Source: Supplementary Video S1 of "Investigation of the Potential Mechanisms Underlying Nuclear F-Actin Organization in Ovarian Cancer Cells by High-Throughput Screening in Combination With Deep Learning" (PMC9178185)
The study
The authors express a nuclear actin probe in human ovarian cancer cell lines, image filamentous actin (F-actin) in the nucleus, and screen kinase inhibitors for effects on it.

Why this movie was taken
It is part of the basic description of nuclear F-actin in living cells. SKOV3 ovarian cancer cells stably express nAc-citrine (green), an actin chromobody (actin-binding probe) fused to the fluorescent protein citrine and a nuclear localization signal; it labels actin, and strong signal is taken to indicate F-actin binding. No drug treatment is mentioned for this movie. Single panel, one colour, no DNA stain. Images were taken on a high-content screening system every 5 min for about 42 h and are played at 10 frames per second. No scale bar or clock is visible in the frames supplied.

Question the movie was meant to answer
How does the nuclear actin probe signal in individual cells behave over time?

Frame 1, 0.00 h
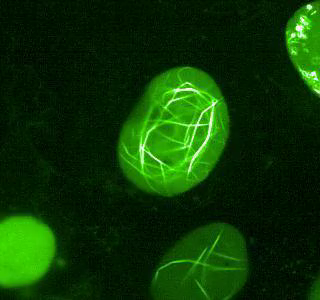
Actin shuttles between cytoplasm and nucleus, carried in by importin-9 and out by exportin-6 with profilin. Cofilin is usually said to join the import complex, but recent binding work shows that it competes with importin-9 for actin (PMC12860355). Most nuclear actin is usually monomeric or in short polymers, serving chromatin remodelling and transcription; in other cells, longer filaments appear briefly after serum stimulation, DNA damage or mitotic exit. In these SKOV3 cells the NLS concentrates the nAc-citrine chromobody in the nucleus, so cytoplasmic stress fibres stay almost unseen. Unbound probe gives an even haze, and probe bound along F-actin gives bright lines. The movie asks whether each nucleus keeps its actin pattern or switches over hours.

At the start, neighbouring nuclei in the same dish hold actin in different states. The central nucleus contains a dense network of long filaments, the brightest probably bundles of many, which bend and meet at junctions and curve around dimmer areas that may be nucleoli. The nucleus below it has only a few long, fairly straight filaments, while the one at the upper edge carries short, bright clumps near its periphery. The lower-left nucleus is bright but uniform, so abundant probe alone does not guarantee visible filaments. Even so, an actin-binding probe imported into the nucleus could itself stabilise filaments or bring actin in with it.

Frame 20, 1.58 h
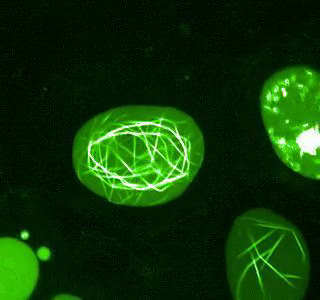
Each nucleus keeps its own actin state, and in the central one the network behaves as a connected, flexible scaffold. That nucleus turns by roughly a quarter circle or less, mostly after 0.8 h, and its bundles turn with it. The main ring stays inset from the envelope, with fine filaments reaching outward, while the inner struts rearrange. The torque probably comes from cytoplasmic motors or actin flow pulling on envelope LINC complexes, with filaments carried along by chromatin or lamina contacts. The ring looks more complete by 0.25 h, but a focus shift could explain this, since bodies beside the uniform nucleus sharpen too. These are probably micronuclei that import the probe.

The sparse nucleus keeps its few straight bundles as it migrates. In the nucleus at the right edge, many of the "clumps" I described are small rings and rods, perhaps curled filaments or actin around nuclear bodies. Its large bright aggregate entered view as the nucleus moved, so its assembly was not seen.

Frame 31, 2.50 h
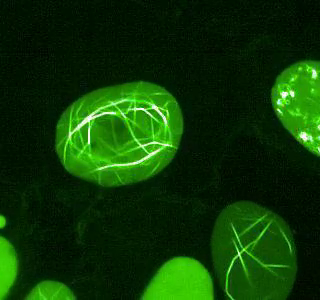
The central nucleus is keeping its F-actin bundles rather than dismantling them. The ring now looks open and sparser, but this same arrangement appeared at 1.92 h, and the dense ring was back five minutes later. The sparse nucleus lost and regained its upper bundle at the same moments, so a focus change explains this better than actin turnover. The bundles therefore probably form a layered cage, and this plane shows them bowing around a dim body, plausibly a nucleolus. The inner-strut rearrangement I described earlier may partly be this focus effect too.

The sparse nucleus carries its crossed bundles along as it migrates, much as before. Serum-induced nuclear filaments in other cells last only seconds to minutes, so persistence here suggests cross-linking, slow depolymerisation or stabilisation by the probe.

The large aggregate leaves view as the right-hand nucleus moves off, so its loss is not evidence of dissolution. A second bright, uniform nucleus enters from below, beside a smaller one with fine filaments.

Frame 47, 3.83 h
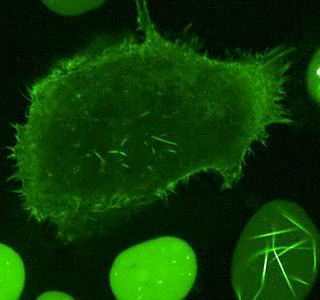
The central cell has lost its nuclear compartment, most likely by nuclear envelope breakdown at mitotic entry, and its F-actin cage collapses minutes after the compartment opens. From 3.42 h the nuclear margin blurs and its outline shrinks, perhaps as the nucleus lifts or folds. At 3.75 h nAc-citrine already fills the cytoplasm and labels the actin cortex and edge protrusions, yet the cage still stands as a connected basket with most of the nuclear haze gone. The bundles therefore outlast the loss of the permeability barrier, at least briefly, and hold their shape without a sealed envelope.

Five minutes later, at 3.83 h, only scattered short rods remain near the former nucleus, probably cage remnants. Mixing likely dilutes actin and probe and exposes filaments to cytoplasmic severing factors such as cofilin. Bundles that lasted hours depend on the nuclear environment, and probe binding alone does not make them permanent. Interphase rupture is less likely because no nuclear body remains, but without a DNA stain chromosomes cannot confirm mitosis.

The sparse nucleus keeps long bundles, while its bright neighbour now shows small puncta, so it is no longer strictly uniform.

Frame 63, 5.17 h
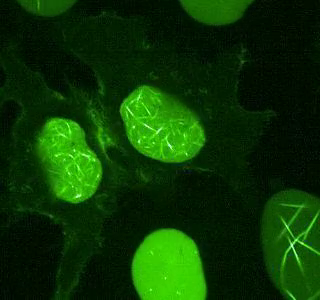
The central cell has divided, which confirms that its nuclear compartment was lost at mitosis, and both daughters are building nuclear F-actin anew. The remnant rods are gone by 3.92 h, so the mother's cage was not passed on intact, at least in this plane. The cell then draws in, leaving retraction fibres. It narrows at a cleavage waist at 4.58 h, about 50 minutes after its probe was released, and by 4.75 h it has become two respreading daughters joined by an actin-rich junction.

By 4.92 h both daughter nuclei are importing nAc-citrine again and already hold faint short filaments and puncta. By 5.17 h they are bright and packed with short, crossing filaments, while the cortex dims as probe leaves the cytoplasm. Brightening alone reflects import, but the resolved lines indicate polymer. In other cells, filaments at mitotic exit help nuclei expand and chromatin decondense; here the one crescent-shaped nucleus fills out to an oval, which fits, though probe-driven assembly remains possible.

The sparse and near-uniform neighbours keep their states, so this reset is specific to the dividing cell.

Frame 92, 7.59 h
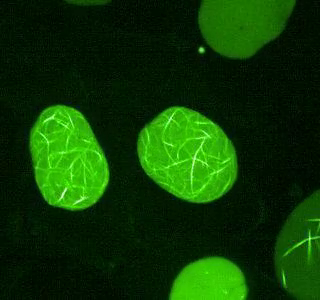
The daughters are turning their post-mitotic filaments into an interphase network instead of clearing them. By 6.00 h both nuclei have expanded, the left one losing its indentation, and nAc-citrine has left the cytoplasm, so import has largely restored the nuclear compartment. The many short, straight filaments of 5.59 h then give way to fewer, longer, curved ones that meet at junctions and follow the nuclear margin. Elongation, end-to-end joining and cross-linking, with loss of short filaments, could all produce this coarsening. In the right daughter, a thick bundle present from about 6.00 h probably persists to 7.59 h; its weakness at 6.75 h coincides with a focus change across all nuclei.

In other cells, mitotic-exit filaments are cleared by cofilin in early G1, so persistence here suggests weak disassembly or stabilisation, possibly by the probe. Both sisters again resemble their mother, suggesting that the tendency to polymerise is inherited even though her cage was not. The sparse and near-uniform neighbours keep their states.

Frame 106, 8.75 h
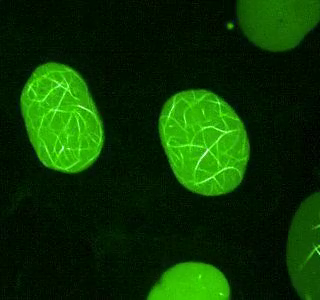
The daughters keep the networks they built after mitosis, and these go on thinning slowly. Filament length per nuclear area has fallen by roughly 15% since the nuclei re-formed, while the stretches between junctions are slightly longer, so the coarsening has not stopped. In the right daughter, the thick bundle and its branch junction persist from 7.59 to 8.75 h while the nucleus turns roughly 30°. The bundle turns with the long axis, so the network is probably anchored to the lamina or chromatin, with the torque arising outside, as proposed for the mother. A second bundle near its lower end becomes more arched, so the scaffold bends as it is carried along.

The left daughter alternates between two recurring patterns, one with stout rods at its lower end, the other with a loop at its upper end. The return of both favours a layered network sampled at different focal depths over rapid assembly and loss. Exchange of actin subunits within persistent bundles remains possible.

The sisters move apart but stay filament-rich. The dim upper nucleus remains filament-free, and its probable micronucleus travels with it, consistent with both belonging to one cell.

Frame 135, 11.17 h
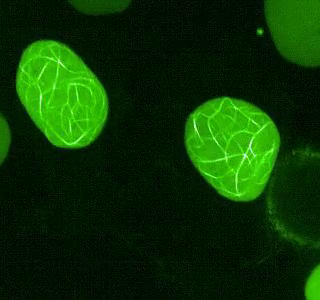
The neighbour with sparse bundles has probably entered mitosis, the second cell here to lose its nuclear compartment. Its long, straight bundles are still present at 10.00 h, and the nucleus creases across its middle at 10.09 h. At 10.17 h nAc-citrine has spread through the cytoplasm, yet two bundles still stand, joined at an angle; by 10.25 h they are gone from view and probe outlines the cell edge. As in the mother's cage, bundles survive the opening of the nucleus for a few minutes at most. The cortex draws in and smooths by 10.67 h, as expected of mitotic rounding, though division has not been seen.

The right daughter moves toward this rounding cell, and by 11.17 h its nucleus is flattened along the facing side. Cortical stiffness and pressure in the rounded cell probably resist it, although its own migration may supply the push. Its arched bundle becomes hard to trace and filaments crowd that margin, while the main bundle and cross-strut persist, having turned with the nucleus. The network therefore deforms with its nucleus rather than holding it rigid. Both sisters remain filament-rich.

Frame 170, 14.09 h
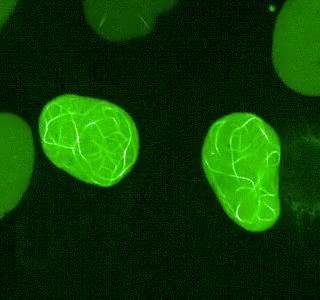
The left daughter's nucleus is being reshaped and then recovers without losing its F-actin scaffold. Its upper end narrows by 12.17 h and a waist forms on one side by 12.67 h; it fills out by 13.59 h and the nucleus turns, with its bundles following. The squeeze probably comes from the cytoplasmic cytoskeleton as the cell moves. Two filament patterns alternate again, each returning after the deformation, which supports a layered, flexible network viewed at changing focal depths.

The right daughter's nucleus goes further, from a flat to a concave face beside the neighbour presumed mitotic, with a lower lobe where filaments arch and meet near the neck.

That neighbour shows faint, fringed edges but no nucleus in view nearly 4 h after its nuclear signal vanished, whereas the mother's daughters re-formed nuclei in about one. Mitotic delay or nuclei out of view could explain this.

As a dim nucleus enters from above, it shows two short, straight filaments from 11.76 h, perhaps already present outside the visible part.

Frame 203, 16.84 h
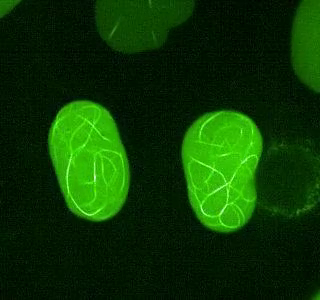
The right daughter's nucleus is being moulded into a kidney shape around its rounded neighbour while its F-actin network holds the same layout. From 14.51 h thick bundles meet at a junction beside the indentation, and a small loop, perhaps around a nucleolus, occupies the lower lobe. The junction fades at times and is clear again at 16.84 h, so focus is the likelier cause than disassembly. The pair shift together toward the left daughter with the indentation kept, so the nucleus is not simply pushing into a fixed obstacle; the cells may adhere or be crowded together.

That neighbour, now almost wholly in view, is a single round cortical outline with no nucleus and no furrow, about 6.5 h after its nuclear signal vanished. This favours prolonged mitotic arrest over hidden daughter nuclei, though a dying rounded cell is possible. In U2OS cells, bundled nuclear actin was linked to a mitotic block (PMC4110419), but the cage-bearing mother here divided promptly.

The left daughter's nucleus turns clockwise by roughly 55° between 14.5 and 15.5 h while it elongates, and its bundles turn with it; the long marginal arc and central rod then persist. The dim upper nucleus keeps its two short filaments for hours, so low probe signal does not preclude stable polymer.

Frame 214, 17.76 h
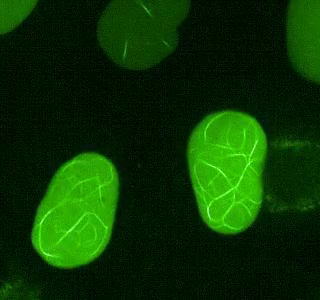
The left daughter's nucleus turns clockwise by roughly 30–40° and shifts away from its sister, and its long arc and central rod turn with it. Two layered patterns still alternate as focus shifts. In the dim upper nucleus, three separate short filaments turn together the other way, so unconnected filaments also seem held by the nuclear interior, perhaps by chromatin or lamina. I counted two there before, but the third was already present at 16.84 h.

The right daughter's indentation becomes shallower, and its thick bundle, hooked above the notch, now runs straighter past it, as expected of a flexible network following relaxing nuclear shape. Its rounded neighbour now shows two nearly parallel edges. This could be anaphase elongation, but no furrow is visible and its far side is out of view, so mitotic exit is unproven.

Fringed, probe-lit cytoplasm appears at the lower left by 17.42 h, then draws back. Another cell there has probably lost its nuclear compartment and begun rounding, though its nucleus was not seen.

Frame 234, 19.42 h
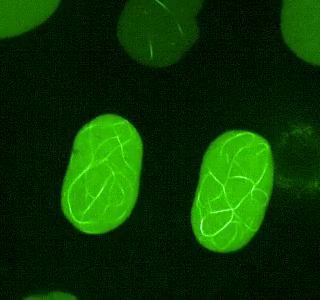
The left daughter's nucleus reverses its rotation, turning clockwise until 18.34 h and then back upright by 19.17 h as it moves toward its sister. Its arc and central rod follow both ways, so the torque driving rotation is not fixed in direction, probably reflecting shifting cytoplasmic forces.

The right daughter's nucleus loses its indentation, becoming nearly straight-sided by 18.34 h and oval by 19.42 h. Its branched network persists, with a loop at the lower end that closes and brightens; bending, new joining or focus could explain this. The rounded neighbour shows a round outline again at 18.34 h, which weakens my anaphase suggestion. It stays nucleus-free about 9 h after its nuclear signal vanished.

The lower-left cell respreads by 18.59 h. A nucleus is in view by 18.84 h, and the cytoplasm loses nAc-citrine by 19.17 h, consistent with mitotic exit and renewed import. Its visible part shows no clear filaments, hinting that persistent post-mitotic networks are not universal here.

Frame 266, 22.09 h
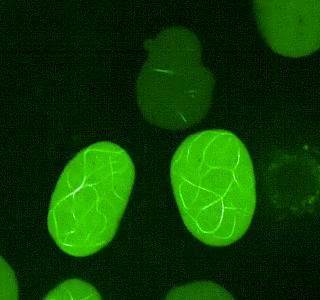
The left daughter keeps a layered F-actin network whose layers come into view in turn. A branched bundle with a thick junction, seen in passing before, shows at 20.43 h and is prominent from about 20.9 h. The marginal arc and central rod return between these views, clearly at 20.59 h and again at about 22 h, so their absences are better explained by focus than by disassembly. The more lasting change is thinning: both sisters now hold far fewer, longer filaments than in the hours after mitosis, with length per nuclear area nearly halved by about 20 h. Gradual bundling or end-to-end joining, with loss of minor filaments, would explain this, although weaker contrast against the haze may contribute. The nucleus is briefly pinched around 21.68 h without losing the junction.

The right daughter's nucleus swings roughly 35° counterclockwise by 21.5 h and broadens as it moves away from its rounded neighbour; its loop and junction largely follow. That neighbour remains nucleus-free nearly 12 h on, its cortex now more punctate, consistent with arrest or deterioration.

The dim upper nucleus proves to be lobed with a small bud. Two of its filaments turn together about 30°, while the third comes and goes. A filament-bearing nucleus enters from below.

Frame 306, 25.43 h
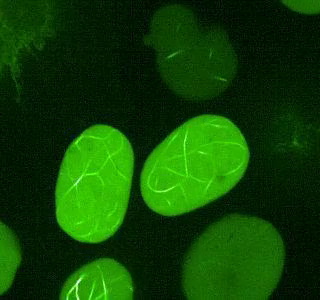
The right daughter's nucleus carries its F-actin network through a clockwise turn of roughly 60°, mostly by 23.76 h, and comes close to its sister. The junction, thick rod and end loop turn together, again suggesting anchorage to lamina or chromatin. Filaments fade in several nuclei at 23.76–24.34 h and reappear by 24.84 h, so focus explains this better than disassembly. The left daughter turns slightly the other way and keeps both its layers: the rod and arc return at 22.43 and 23.09 h, the branched bundle gives way to the arc layer around 24.9 h, and the bundle is back by 25.09 h. In the dim lobed nucleus all three filaments are visible again, so the third had probably only left focus.

The rounded neighbour is now a small, irregular actin patch without a nucleus, about 15 h after its nuclear signal vanished, making deterioration or detachment likelier than mitotic exit. Another cell with probe-lit cortex enters at the upper left and ends fringed and irregular, perhaps mitotic, though no nucleus or division is seen. A large nucleus entering from below is filament-free, beside one with thick bundles.

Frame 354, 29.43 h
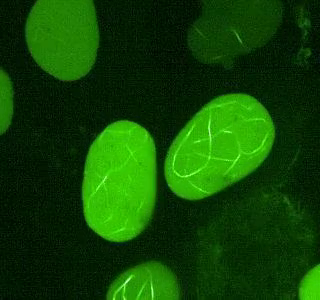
The large filament-free nucleus below the sisters has lost its compartment, probably at mitotic entry. It narrows by 28.76 h, and dark creases cut into its edge at 28.93 h, as when the envelope folds in prophase. By 29.09 h the nucleus is gone and nAc-citrine fills the cytoplasm and marks a fringed cell edge. A short bright rod, seen inside it from about 27.8 h until the creasing, could be newly bundled actin or an aggregate; it disappears with the nucleus. The uniform nucleus at the upper right probably does the same, since fringed cytoplasm replaces it by 28.76 h and then retracts to a beaded strand. Entry therefore does not require a filament network, though division is not yet seen.

The fringed upper-left cell regains a nucleus by 26.09 h that enlarges and stays filament-free, supporting mitotic exit and showing that post-mitotic nuclei need not build lasting networks.

The right daughter's lower loop now appears joined to its thick rod, and its opposite arc is kinked, suggesting slow rewiring, although focus may contribute. The left daughter's branched bundle alternates with focus. The dim lobed nucleus turns counterclockwise by at least 60°, carrying its separate filaments.

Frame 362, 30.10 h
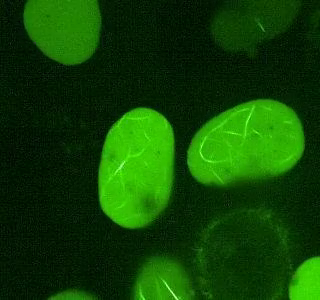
The large cell below the sisters is now rounding up, which strengthens the case for mitotic entry. Its spread, fringed cytoplasm of 29.43 h draws in to a smaller, nearly circular cortical outline by about 29.7–30.1 h, with fine fringes that may be retraction fibres. Cortical actomyosin tension and osmotic swelling drive such rounding in other cells. No furrow is visible yet.

The right daughter's nucleus turns clockwise by roughly 20° over the same period, and the side facing this cell becomes flat to slightly concave, echoing its earlier moulding. The rounded cell may be resisting or pressing on it. The thick rod and end loop turn with the nucleus, while the arcs on the opposite half fade as the facing margin blurs. That half is probably tilted or lifted out of focus, so filament loss cannot be inferred.

The left daughter keeps its branched bundle, its curved arm shifting back and forth with focus. A dim patch near its lower end deepens intermittently, perhaps a nucleolus or surface dent.

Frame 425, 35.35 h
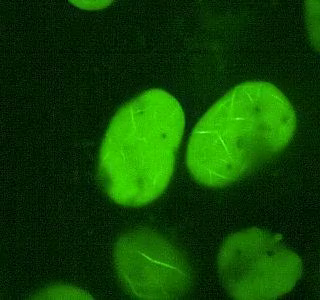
The large cell below the sisters divides and leaves mitosis without rebuilding visible F-actin. Its round cortex elongates at 30.60 h, and at 30.68 h it has separated into two outlines, about 1.6 h after its nucleus was lost. Both daughters then regain nuclei: the upper one fills with nAc-citrine by 31.18 h as a lobed nucleus, and its sister's nucleus appears at the field edge. The upper nucleus rounds up and keeps a notch, staying filament-free to 35.35 h, so cells again seem to differ in their tendency to build nuclear networks after mitosis.

The dim lobed nucleus enters mitosis next. A short filament is still present at 33.60 h; by 33.85 h its probe has dispersed, and a faint, rounded cortex follows. That outline pinches at 34.93–35.02 h, as in cytokinesis, and two hazy bodies flank a bright junction by 35.35 h.

The right daughter's nucleus turns counterclockwise by roughly 20–25° by 31.01 h, carrying its network along. In both sisters two filament layers alternate, one of long straight rods at 34.51 and 34.93–35.02 h, so the left daughter's branched bundle leaves view by focus and returns at 35.10 h. The right daughter's indentation also vanishes and returns with these layers, so it may be a sloping surface and not only an imprint of its neighbour.

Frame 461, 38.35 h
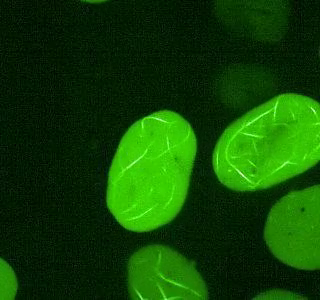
The dim lobed cell has completed mitosis, after the pinching of its cortex. Two small, faint nuclei now brighten on either side of the actin-rich junction by 35.60 h, the junction fades by about 35.8 h, and the nuclei enlarge by 36.85 h, as expected when new envelopes resume importing nAc-citrine and chromatin decondenses. Neither nucleus shows clear filaments, unlike their mother, although weak probe signal and poor focus could hide fine ones.

The right daughter's nucleus turns clockwise by roughly 10–15° as it moves away from its sister, and its long marginal arc turns with it. The arc meets a straight rod at the lower end, and a second rod along the opposite side comes into view as that margin sharpens and fills out. The left daughter's branched bundle is again in view by 35.85 h, which fits persistence outside the focal plane. Filaments in several nuclei weaken together at 36.35 and 37.85 h and then return, again favouring persistent polymer.

The recently re-formed nucleus below smooths much of its notched edge by 35.85 h yet stays filament-free, so nuclear reshaping can proceed without visible bundles.

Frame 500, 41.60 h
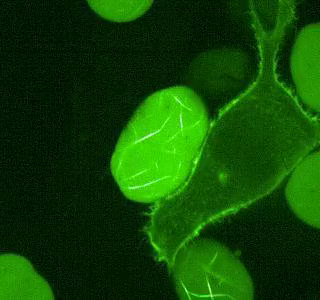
The right daughter has lost its nuclear compartment, most likely by envelope breakdown at mitotic entry, about 36.5 h after its own birth. Through 40.52 h its F-actin shows alternating layers as focus shifts, but at 40.94–41.02 h the nucleus looks different: bundles at one end are kinked and crowded, while dark creases cross a dimming opposite end. In other cells, dynein on microtubules folds the envelope in prophase, which could crumple the attached network; condensing chromatin could also exclude probe.

At 41.10 h nAc-citrine is already escaping into the cytoplasm while the crumpled bundles still hold their places. By 41.18 h the nucleus is gone, and only small bright bodies and short rods remain; at 41.60 h a single faint body is left, perhaps collapsed bundles or an aggregate. A scaffold kept for over 30 h therefore goes within about ten minutes, most of it in the five after leakage begins. This repeats its mother's sequence, in which bundles briefly outlast the sealed nucleus, and again ties persistence to nuclear conditions. Probe now labels the cortex, fringed edges and a branched extension of the still-spread cell; rounding and division are not yet seen.

The sister nucleus, pressed close to this cell's edge, keeps its long bundles, so the sisters are no longer synchronous.

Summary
The NLS holds nAc-citrine in the nucleus, where unbound probe gives haze and F-actin-bound probe gives lines. Neighbouring nuclei hold dense networks, a few bundles, clumps or no visible filaments (0.00 h), and mostly keep these states for hours. The central cell's cage still stands when probe first fills the cytoplasm (3.75 h) and is short rods five minutes later. The cell cleaves at 4.58 h, and its daughters' nuclei re-import probe and hold short filaments by 4.92–5.17 h. These coarsen slowly into fewer, longer, curved and branched filaments, with length per nuclear area nearly halved by about 20 h. Both daughters keep their networks through rotation and bending, and most apparent gains and losses are layers moving through focus. The right daughter loses its compartment and nearly all its network within about ten minutes (41.02–41.18 h), while its sister keeps its bundles. Other cells also lose filaments with the nucleus, so persistence seems to require nuclear conditions. Some nuclei re-form without visible filaments.

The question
The movie answers it partly. In one lineage it shows clearly that filamentous signal lasts for many hours, collapses within minutes once the nuclear compartment opens, and is rebuilt after division: compare 0.00, 3.75, 3.83, 5.17, 7.59, 16.84, 29.43, 41.10 and 41.18 h. Other cells show that patterns differ stably between nuclei, and that bright probe need not mean filaments. Most neighbours leave the field, so their histories are incomplete, and the final mitotic entry is not followed to division. A moving focus and absent DNA stain limit claims about minute-scale turnover. The movie also cannot separate natural F-actin from filaments stabilised by the probe, or measure subunit exchange.

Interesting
A tendency to build networks may be inherited. Both daughters came to resemble their mother, although her cage was dismantled, and a companion movie (S2) shows the same in another cell. The large, nearly filament-free cell that divided at 30.68 h gave a filament-free nucleus. Against this, the dim cell with a few filaments gave two nuclei without clear ones, though faint and poorly focused. Cofilin, importin-9 or probe levels could set the state. Confidence is moderate, from few families. Tracking many lineages, then staining these factors, would test it.

Networks turn with their nuclei. Arcs, junctions and even unconnected filaments rotate together, most clearly at 14.5–15.5 h and 17–25.43 h, suggesting attachment to lamina or chromatin. The co-rotation is fairly certain, the anchor is not. Lamin or emerin depletion and disruption of LINC complexes, with 3D imaging, could separate attachment from the external torque.

Post-mitotic filaments mature. Many short filaments give way to fewer, longer, curved ones from 5.17 h to about 20 h, possibly by joining, bundling and selective loss. Confidence in the coarsening is good, but in the mechanism low. Fast 3D imaging and photobleaching, with formin inhibition, cross-linker depletion and a low-expression probe, would help distinguish these.

